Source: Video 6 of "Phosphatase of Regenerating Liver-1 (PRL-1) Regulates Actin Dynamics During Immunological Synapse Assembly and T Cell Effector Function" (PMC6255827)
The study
The authors examine the expression, location and function of phosphatases of regenerating liver (PRLs), mainly PRL-1, in human CD4 T cells during activation and assembly of the immunological synapse, the contact a T cell forms with an antigen-presenting cell.

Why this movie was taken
To follow PRL-1 and F-actin together during early adhesion of a T cell to an activating surface, which stands in for the antigen-presenting cell. A live Jurkat cell (human CD4 T cell line) co-expresses GFP-PRL-1 (green) and LifeAct-TagRFP (red, reports F-actin). It settles on glass coated with ICAM1-Fc, anti-CD3ε and anti-CD28. TIRF microscopy, penetration depth 150 nm, so only signal close to the glass is seen. Left panel: GFP-PRL-1 (grey); middle: LifeAct (grey); right: merge. One frame per second; printed clock (min:s) runs from 00:00 to 01:39. Scale bar 10 µm.

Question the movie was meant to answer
How are PRL-1 and F-actin distributed at the contact with the surface, and how does each signal change over time?

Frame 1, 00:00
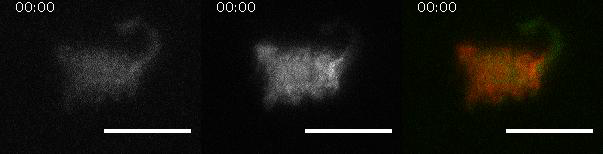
A Jurkat T cell is beginning to build an immunological synapse on glass that imitates an antigen-presenting cell: anti-CD3ε triggers the T cell receptor, anti-CD28 supplies costimulation, and ICAM-1 engages the integrin LFA-1. In T cells generally, these signals drive Arp2/3-dependent actin polymerization, which spreads the membrane outward and later organizes a peripheral actin ring around an actin-poor centre. PRL-1 is a prenylated phosphatase with a basic tail, known to associate with the plasma membrane and endosomes, so it could act where receptor signalling meets actin remodelling. The movie asks whether it shares the actin's distribution and timing.

The cell has already touched down, with a footprint of roughly 9 by 7 µm, but spreading looks incomplete. LifeAct fills the whole contact, and F-actin is denser at some corners and along one side, with small projections at the margin and no ring or cleared centre. This suggests local, uneven protrusion. GFP-PRL-1 is faint and diffuse across the same footprint, without evident clusters. It also continues into a thin, curved process leaving the actin-rich side, where LifeAct is weak. That process is probably a membrane extension or trailing tether with little F-actin; because TIRF reads only the closest 150 nm, dim areas may also be incompletely attached.

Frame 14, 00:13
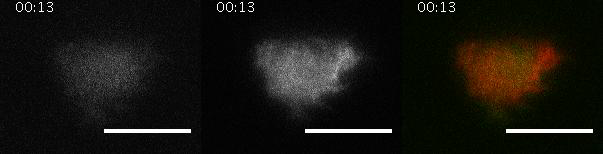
The T cell is still probing the surface, extending its contact locally rather than as an even ring. Within about 6 s, F-actin pushes into the base of the curved process that PRL-1 marked at the start, while the rest of that process fades from the TIRF layer, either retracting, lifting off or merging with the spreading margin. By 00:11 the actin has built a dense protrusion there, probably by branched polymerization downstream of receptor and integrin signals. This weakens my trailing-tether reading: part of that process was membrane that actin then entered.

The small projections on the opposite margin smooth out by 00:06, and from 00:11 a faint new extension appears there, with PRL-1 visible and LifeAct weak. Thin membrane, or a bleb, may again be preceding actin. PRL-1 otherwise stays diffuse, without matching the actin-dense protrusion, so it does not simply follow F-actin; it may just report plasma membrane near the glass. No actin-poor centre has formed.

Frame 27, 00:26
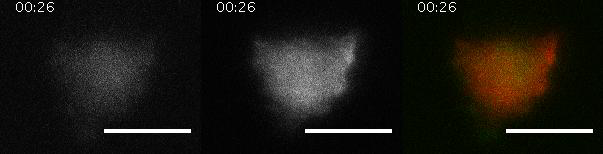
The T cell is now enlarging its contact, but it has to lay down its main extension twice. PRL-1 in the extension that appeared at 00:11 peaks at 00:14, halves within a second as the membrane lifts or withdraws, and recovers only from about 00:20, when F-actin also refills its base. Too few receptor or LFA-1 contacts may have formed to hold the first attempt, though neither is labelled. By about 00:22 F-actin fills much of the notch beside the dense protrusion. The protrusion itself narrows into an actin-rich band along the margin and sharpens into a pointed corner, probably as branched polymerization pushes out the stretches between anchored points.

PRL-1 again reaches slightly beyond the actin: a faint streak at the corner from 00:15 is followed by LifeAct there by 00:20, and at 00:24–00:26 a dim PRL-1 zone lies outside the advancing actin edge. Most newly covered points show PRL-1 first, typically by 1–3 s. This supports thin membrane reaching the glass before dense F-actin. Elsewhere PRL-1 stays diffuse, without enrichment in the actin band. F-actin still covers the middle, so no ring has formed.

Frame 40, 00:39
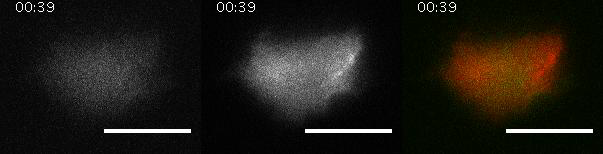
The T cell opens a second spreading front on the flank opposite the actin-rich band, and its contact widens by roughly 2 µm. PRL-1 crosses the old edge of this flank from 00:28 and is well established in the new strip by 00:31, whereas F-actin there takes until about 00:37 to reach a similar share of its own average. Just behind that edge F-actin thickens by about 40% between 00:28 and 00:32, then stays dense to 00:39. A rise within seconds followed by a plateau suggests local polymerization, probably Arp2/3-driven, that soon comes into balance with disassembly. The earlier extension also fills with F-actin by 00:30–00:35, again after PRL-1. The pointed corner is an exception: a thin actin-containing spike projects there at 00:33–00:35, beyond detectable PRL-1.

The original band stops marking the outermost edge: by 00:39 it is a sharp stripe with dimmer F-actin beyond it. Either new lamellipodium has grown past it, or retrograde flow has carried it inward as a bundle or fold.

F-actin now favours two flanks over the middle, perhaps a first step towards peripheral actin, but the centre is not cleared. PRL-1 stays faint and diffuse, enriched in neither flank, so it is relatively more prominent centrally mainly because actin there is thinner.

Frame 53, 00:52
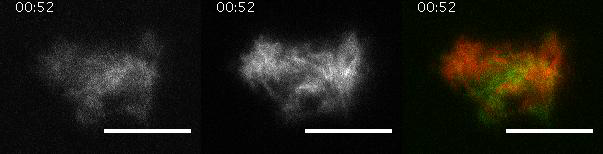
The T cell shifts from spreading to reorganizing its contact, and PRL-1 becomes concentrated for the first time. Until about 00:45 the cell still fills the notch beside the actin stripe, with PRL-1 again slightly ahead of F-actin; the contact then stops growing and loses roughly a tenth or more of its area by 00:52. By 00:46 the stripe has broken into small foci near the margin, which fits a disassembling bundle or fold better than one carried far inward.

From about 00:45 PRL-1 gathers in a focus just inside that flank. It brightens to 00:50, then broadens into an irregular central patch. Since PRL-1 signal itself rises, thinner actin no longer explains its central prominence. PRL-1-bearing recycling endosomes, which travel to the synapse in Jurkat cells (PMC7177812), may be arriving, or central membrane may be pressing closer to the glass.

Between 00:48 and 00:52 the even actin sheet rapidly resolves into dense flanks, strands and actin-poor gaps, probably through local disassembly and bundling; because PRL-1 texture sharpens in the same seconds, tighter adhesion or sharper focus could contribute. PRL-1 fills some gaps, but a notch at one margin loses both signals, suggesting membrane lifted there. No complete actin ring exists yet.

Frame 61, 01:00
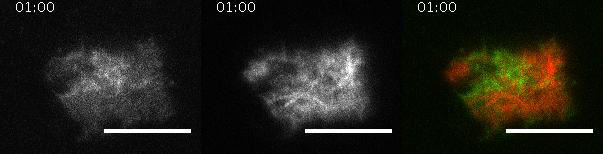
The T cell now separates PRL-1 from dense F-actin. PRL-1 is most sharply concentrated in a bright central patch at 00:53–00:55, with strands radiating from it towards the margin, and by 00:59 it is a broader, uneven patch nearer one edge that persists at 01:00. Its average density in the contact has risen by about half since 00:46 while LifeAct's has hardly changed, so closer contact of the whole membrane does not explain it. The strands could be tubular endosomes, perhaps along microtubules, or membrane folds pressed to the glass; neither is labelled.

Within the contact the two signals lose their earlier positive correlation, which falls from about 0.4–0.5 to near zero by 00:56. The broad actin lobe on one flank shrinks to a compact spot, holding a short bright rod at 00:53–00:57, probably through local disassembly or contraction. The other flank stays dense.

The notch refills with both signals by about 00:56, so that membrane lifted only briefly. A faint PRL-1 patch lands outside the neighbouring edge at 00:53–00:57 but largely fades by 00:59, before dense F-actin reaches it, so this probe failed to hold. F-actin with curved bundles thickens behind that edge. Dense actin now partly borders the PRL-1 zone, an incomplete and lopsided step towards a ring.

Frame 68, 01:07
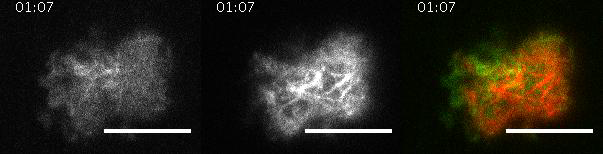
The T cell now remodels the actin at its contact from a diffuse meshwork into a network of bundles, and its footprint begins to grow again, by roughly a fifth from 01:00. From 01:01, F-actin strands sharpen around an actin-poor gap 1–2 µm wide inside the dense flank. More gaps open by 01:05, and the struts between them thicken markedly by 01:07. Crosslinking or myosin II contraction probably gathers filaments into these bundles; in Jurkat synapses, formins and myosin II build comparable actin arcs (reviewed in PMC5560663), but none of these is labelled here. The brightest bundles now cross the middle, which weakens my reading of a step towards a ring.

On the opposite flank, the compact actin spot fades by about 01:04. The central PRL-1 patch persists but breaks into strands and small foci. By 01:04–01:07, ragged PRL-1 lobes reach beyond the actin at this flank and the adjoining margin, the largest PRL-1-only border so far. Weakly supported membrane, perhaps blebs, may be touching the glass there. PRL-1 does not trace the new bundles, but because they cross the PRL-1-rich middle, the two territories begin to overlap again.

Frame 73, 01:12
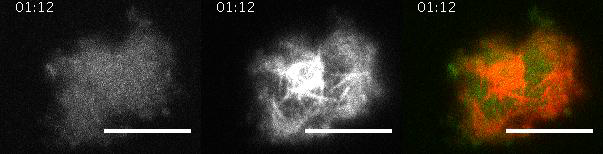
The T cell now builds a dense F-actin platform in its central contact, the reverse of the actin-poor centre expected of a mature synapse, while its footprint keeps spreading and total F-actin at the glass rises by almost a third. The central bundle lengthens and thickens to 01:09, then the area beside it fills quickly, giving an angular patch roughly 4 µm across by 01:11–01:12. One straight border stays nearly in place while the patch fills, favouring local polymerization, perhaps Arp2/3-driven, over simple gathering of bundles, although myosin contraction could contribute. LifeAct there rises by at least half as PRL-1 falls by about a fifth, so closer membrane apposition alone is unlikely.

The patch grows into territory where PRL-1 formed small foci until 01:09. These fade by 01:10–01:11, leaving PRL-1 almost uniform; the PRL-1 carriers may have left the TIRF layer, merged with the plasma membrane or been displaced by actin. PRL-1 now stands out in gaps beside the patch mainly because actin there is thin.

At the margin, ragged PRL-1 lobes on one flank shrink, while a slender actin-poor process extends elsewhere. A brief PRL-1 bulge at 01:09 again precedes actin advance on the dense flank.

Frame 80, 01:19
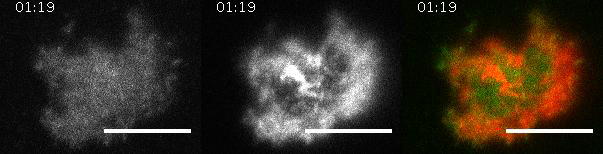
The T cell now dismantles its central actin platform and strengthens F-actin all around its margin, its clearest step yet towards a ring. The platform hollows from within at 01:12–01:14, opens into a broken loop by 01:16, and shrinks to a short, oblique bar by 01:19. It was therefore a transient burst lasting seconds, not a stable central structure. Loss from inside, with little inward movement of its borders, suggests filament disassembly, perhaps by cofilin, more than contraction. Total F-actin at the glass still rises over this interval, so the central loss is more than matched by assembly at the margin: actin on the weaker flank roughly doubles, and the contact approaches its widest.

On the dense flank, the thin bundles give way by 01:16–01:17 to a broad, smooth band that curves along the margin, probably a branched lamellipodial meshwork, though slight defocus could also blur bundles. Actin-poor areas now flank the bar, but the ring is incomplete.

PRL-1 stays diffuse and level as the platform collapses, so its prominence in the cleared areas again mostly reflects less actin. F-actin fills the base of the slender process by 01:17–01:19, after PRL-1, while faint PRL-1 lobes probe beyond the opposite flank.

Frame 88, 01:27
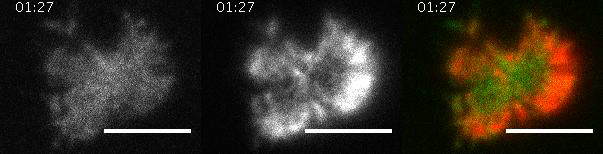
The T cell now concentrates F-actin in a peripheral crescent around actin-poor central areas, a partial, one-sided version of the synaptic actin ring. The central bar thins steadily and is nearly gone by 01:27, while the dense flank gains at least a quarter in brightness, much of it before 01:24. Its outer edge does not advance, so new polymerization there is probably balanced by retrograde flow or resisted by membrane tension. Actin freed centrally could supply the rim, but total F-actin at the glass peaks near 01:21 and then falls by about a tenth, so disassembly now outpaces what the rim gains.

By 01:24–01:27, radial slits divide the crescent. PRL-1 also appears to dip in some, suggesting membrane folding or lifting between adhered segments. A short radial bundle beside the crescent sharpens until 01:24, then dims. The opposite flank becomes indented and the upper notch deepens, so contact is being lost locally.

PRL-1 keeps its central level and only thins a little towards the outer contact, so its centre becomes relatively, not absolutely, stronger. Its total does not fall with F-actin, which argues against simple lifting of the cell. In a small outlying patch where PRL-1 had landed by 01:18, F-actin builds a few seconds later.

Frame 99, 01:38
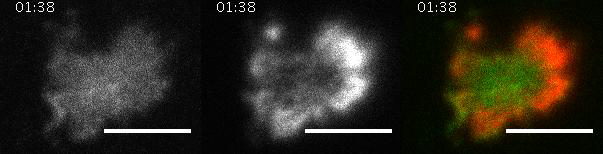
The T cell now has its most synapse-like layout so far: a single actin-poor centre enclosed by an uneven, broken F-actin rim. The remains of the central bar disperse by about 01:31, and the two cleared areas merge into one by 01:36–01:38. The footprint shrinks slightly, so this is reorganization rather than spreading. Total F-actin at the glass falls by a further fifth while total PRL-1 barely changes, so net actin disassembly is more likely than the cell lifting away; some LifeAct bleaching cannot be excluded. In other T cells, central actin drops within about a minute of contact (PMC4448150), and calcium entry promotes depolymerization while confining polymerization to the edge (PMC4956410). Calcium is not reported here, and I see no actin clearly streaming inward.

The rim is not spared: the dense crescent dims from about 01:34 and its edge retreats by roughly 0.7 µm, its slit deepens and splits it into two blocks, and the small radial bundle beside it shortens and fades. Across the notch, the outlying patch condenses into a compact actin focus that drifts towards the cell, and the broader PRL-1 patch shrinks around it.

PRL-1 still extends under the rim and into an actin-poor process on the weaker flank. Its central level is unchanged, so the sharp PRL-1 core in the overlay owes to actin clearing rather than new PRL-1 accumulation.

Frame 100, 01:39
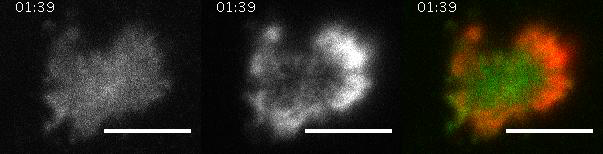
The T cell keeps its synapse-like layout to the end of the recording: an uneven F-actin rim, densest on one flank, around an actin-poor centre where PRL-1 is relatively prominent. One second is too short to show much turnover, and the dense crescent and cleared centre barely change.

The clearest difference is at the weaker flank, where a faint link of F-actin between the outlying focus and the rest of the rim, just detectable at 01:38, becomes distinct. PRL-1 strengthens along the same link and is visible at the focus. Both signals returning together suggests membrane settling back onto the glass, perhaps with some new polymerization or with the focus being drawn back to the cell, but one second cannot settle this. The neighbouring notch stays open, so the ring remains incomplete.

Across the movie, PRL-1 often reached new margins before dense F-actin and concentrated centrally only from about 00:45 to 01:09. It then spread evenly but kept a higher density at the glass than at the start. Its final central prominence comes from actin clearing, since central PRL-1 has been level since about 01:12. These distributions do not show whether PRL-1 regulates actin.

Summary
A T cell reads receptor and integrin ligands on a surface and remodels its cortical actin into an immunological synapse; here coated glass replaces the antigen-presenting cell. The Jurkat cell starts with a small contact, about 9 by 7 µm, evenly filled with F-actin (00:00). It spreads by local protrusions, some withdrawn and laid down again, and roughly doubles its contact area by 00:45. It then pauses and shrinks a little (00:46–00:57) while the actin sheet breaks into dense flanks and gaps and PRL-1 gathers centrally. A second spreading phase follows (about 01:01–01:20). F-actin gathers into bundles (01:07) and fills a central platform (01:11–01:12), which hollows within seconds and leaves a bar by 01:19 while the margin strengthens. Total F-actin at the glass peaks near 01:21 and then drops by almost a third. By 01:36–01:39 an uneven, broken rim surrounds one actin-poor centre. Net disassembly, with polymerization surviving mainly at the edge, would explain this; in Jurkat synapses calcium entry does this (PMC4956410), but calcium is not reported here.

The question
The movie answers the question for this cell. F-actin covers the whole contact at 00:00 and 00:39, forms central bundles at 01:07 and a platform at 01:12, and ends as a broken peripheral rim. PRL-1 occupies nearly the whole contact throughout, though it is weaker under the rim. It is faint and diffuse early, concentrates in a central patch and foci from 00:45 to 01:09, and then becomes almost uniform. Its average density rises by more than half around 00:46–01:03 and stays there, while total PRL-1 holds as F-actin falls. Inside the contact the two signals correlate early (about 0.5), separate at 00:55–01:04, overlap again at 01:08–01:16, and end inversely related (about −0.3). PRL-1 is level in the centre from about 01:12, so the final PRL-1 centre in the overlay comes from actin clearing. The paper's companion β-actin movie shows the same pattern, steady PRL-1 inside a forming actin ring. One cell, a weak PRL-1 signal and no membrane marker in this recording limit the answer.

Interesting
PRL-1 reaches most new margins 1–3 s before dense F-actin between 00:13 and 00:48, and again on several later fronts. Thin membrane or blebs may land first, with actin following. I am confident of the order in this cell, but not that PRL-1 is special: in a companion movie CD3ζ reaches most new contact as early as PRL-1 or earlier, and in the β-actin movie neither signal consistently leads. Co-imaging a neutral membrane marker with LifeAct, and comparing catalytically inactive PRL-1, would test this.

The central PRL-1 patch, strands and foci (00:45–01:09) are followed by a lasting rise in PRL-1 across the contact. Recycling endosomes, which carry PRL-1 to the synapse (PMC7177812), could be delivering it to the plasma membrane; folds or tighter adhesion could also contribute, because both signals sharpen at 00:48–00:53. The rise is clear, its source uncertain. Rab11 or transferrin receptor co-imaging, a membrane dye and microtubule disruption would separate these.

The central actin platform fills and hollows within about 10 s (01:07–01:16), before the rim forms, while PRL-1 there does not rise. It could be a polymerization burst tied to receptor signalling or a response to close adhesion; the outward actin waves of primary T cells were not found in Jurkat cells (PMC12936205). I am confident it is transient, but it may be peculiar to this cell. Calcium imaging, acute Arp2/3 or myosin II inhibition, and more cells would help.

